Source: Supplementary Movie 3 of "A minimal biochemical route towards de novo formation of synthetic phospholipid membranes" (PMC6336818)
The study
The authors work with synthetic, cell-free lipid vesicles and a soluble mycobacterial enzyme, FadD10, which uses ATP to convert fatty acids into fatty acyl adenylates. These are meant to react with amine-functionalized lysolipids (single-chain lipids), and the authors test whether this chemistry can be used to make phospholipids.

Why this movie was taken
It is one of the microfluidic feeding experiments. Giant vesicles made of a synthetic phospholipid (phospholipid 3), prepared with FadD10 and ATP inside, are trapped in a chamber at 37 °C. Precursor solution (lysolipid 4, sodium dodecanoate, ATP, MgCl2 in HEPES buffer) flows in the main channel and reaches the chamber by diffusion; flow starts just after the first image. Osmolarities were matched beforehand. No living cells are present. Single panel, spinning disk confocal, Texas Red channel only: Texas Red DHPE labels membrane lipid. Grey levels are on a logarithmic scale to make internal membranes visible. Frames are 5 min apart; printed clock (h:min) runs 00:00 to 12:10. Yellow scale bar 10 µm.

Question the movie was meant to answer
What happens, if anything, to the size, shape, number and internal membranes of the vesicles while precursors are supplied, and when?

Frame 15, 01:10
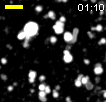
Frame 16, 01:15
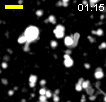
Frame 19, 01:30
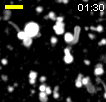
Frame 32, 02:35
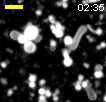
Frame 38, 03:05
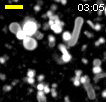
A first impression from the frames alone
Some small parents seem to be used up, leaving only their outgrowths. Seen: the lower-right pair begins as two saturated spheres and ends as a dim rosette beside a hollow compartment about 7 µm across. The tubule-bearing neighbour is a bright sphere at 01:00, but late in the movie its body is hard to tell from the beads of its own tubule. The small central vesicle fades as a dim bud appears on it. Inference: a finite membrane store may be converted into thin-walled compartments, so the original vesicle loses its identity without dividing. Bleaching shifts all grey levels together and small vesicles leave saturation first, so part of this may be display.

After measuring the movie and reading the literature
Small vesicles dim together but are not emptied
Small bright lipid vesicles dim while faint pouches appear on them, but all 12 followed in this film dim and leave the bright end of the display roughly in order of starting brightness, and the four named bodies can still be seen at the end, so the film does not show that pouches use them up.

Vesicles made of many stacked membranes hold more lipid than their outline needs. If feeding lets that store unfold, a small vesicle might be spent on its own outgrowths. The first reader suggested this for three families. The deciding test, linear dye per family in z-stacks with a bleaching control, cannot be run on this log-scaled, clipped movie.

The shapes are there. The lower-right pair becomes a grey rosette beside a hollow ring about 7 µm wide, the tubule's parent shrinks to a bead, and the central vesicle dims beside a faint bud. The other small vesicles inspected also gained buds.

"Used up" goes too far. All four named bodies are visible in the last frame: three by line profile, the tubule's parent only barely (120 against 98), and the central one by eye. Early saturation is partly display, since every object brightens between frames 3 and 4.

Dimming is general: 12 of 12 tracked small vesicles dim, and the time at which grey drops below 200 follows starting grey (rho 0.96). That order fits any shared fade, so it does not name the cause. The named four do lose more, 69 grey levels against 54 in eight others. This goes against my reading, though they were picked for conspicuous outgrowths and the difference was not formally tested.

In Movie 4, also fed, 27 of 36 usable listed tracks end with no larger area, and all 27 dim. At matched starting brightness, five without area gain lose 87-133 and four with gain lose 67-95. Fading itself shrinks the thresholded area, so this test is biased, but it gives no sign that outgrowth drives dimming. Wall dye and background fade too. In control Movie 7, 192 spots fall from median 246 to 39, though its display level changes.

Bleaching alone also fits poorly. Two outgrowth walls in the main movie go 126 to 117 and 197 to 200 while bodies lose 37-81; two dim bud-free specks lose 6 and 13. Dye spreading into new membrane would do this; so, in part, would a display offset.

The paper shows multilamellar starting vesicles, swelling that loosens them, growth and division. The passages read do not discuss small parents, and Fig. 3c omits the pair. The nearest opened result is giant bilayers fed from a lamellar reservoir (PMC6510758); synthesis-linked budding is also known (PMC6336860).

Verdict: dimming and buds are seen. Their cause is untested. The apparent selective disappearance is best read as a shared fade through a clipped log display, with ordinary membrane spreading possible.

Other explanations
Parents used up into outgrowths (the reader's reading), about 15%. FOR: bodies dim more than walls; the named four lose 69 against 54. AGAINST: 4 of 4 bodies remain visible; in Movie 4, 27 of 27 bodies without net area gain also dim, which meets the reader's own refutation, subject to the bias stated above.
Loss of lipid or dye to solution by surfactant action, about 13%. FOR: in control Movie 7 (192 spots) median grey falls from 246 to 39 by the end, and the paper calls this solubilization. AGAINST: in the main movie hollow membranes persist and grow. Movie 7 also changes display level, so its rate is not comparable.
Pure bleaching or gain drift, about 12%. FOR: wall line and background fade in Movie 4; shared order of fading. AGAINST: outgrowth walls and specks hold grey in the main movie, unless display offset compresses them.
Focus shift, about 5%. FOR: no z-stack. AGAINST: neighbouring walls stay sharp while all small bodies fade.

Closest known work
Nearest opened: PMC6510758 (opened, passages): giant bilayers swell from a lamellar reservoir on beads and stay attached. Same: a lamellar store feeds a thin-walled compartment. Differs: hydration on beads, no lipid synthesis. 
PMC6336860 (opened, passages): giant vesicles bud as phospholipid is made in situ, with Texas Red-DHPE; mother area and volume measured. Same: budding with synthesis. Differs: other chemistry; no depletion of a multilamellar store in passages read.
PMC6336818 (source, opened): multilamellar start and outgrowths; no fate of small parents.
PMC10598287 (abstract only): lysolipid-induced asymmetry makes liposomes bud.
PMC7441142 (abstract only): a multilamellar vesicle as reservoir for an adhering unilamellar vesicle.
Left as new: only the unproven suggestion that a small fed multilamellar vesicle could be spent on its outgrowths.

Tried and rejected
Linear dye total per family: not possible (log display, clipping). Equal-brightness bud-free vesicles in the main movie: none found among those inspected; two dim specks used instead, which are not brightness-matched. Debris track (89,36) was contaminated by the passing tube and dot (97,89) by moving objects. v49_15 and v54_96 jumped to neighbours and were left out; some Movie 4 tracks jumped too. Central-body profiles in a check fell on a neighbouring vesicle and were dropped. Lower-right p90 and long-tube p85 come from fixed boxes that moving compartments leave (for instance long tube 123->109, frames 50-115, which is a loss); little weight. Movie 4 connected area is threshold-dependent and can merge neighbours. A last Movie 4 zoom was refused because calls had run out (a check block).

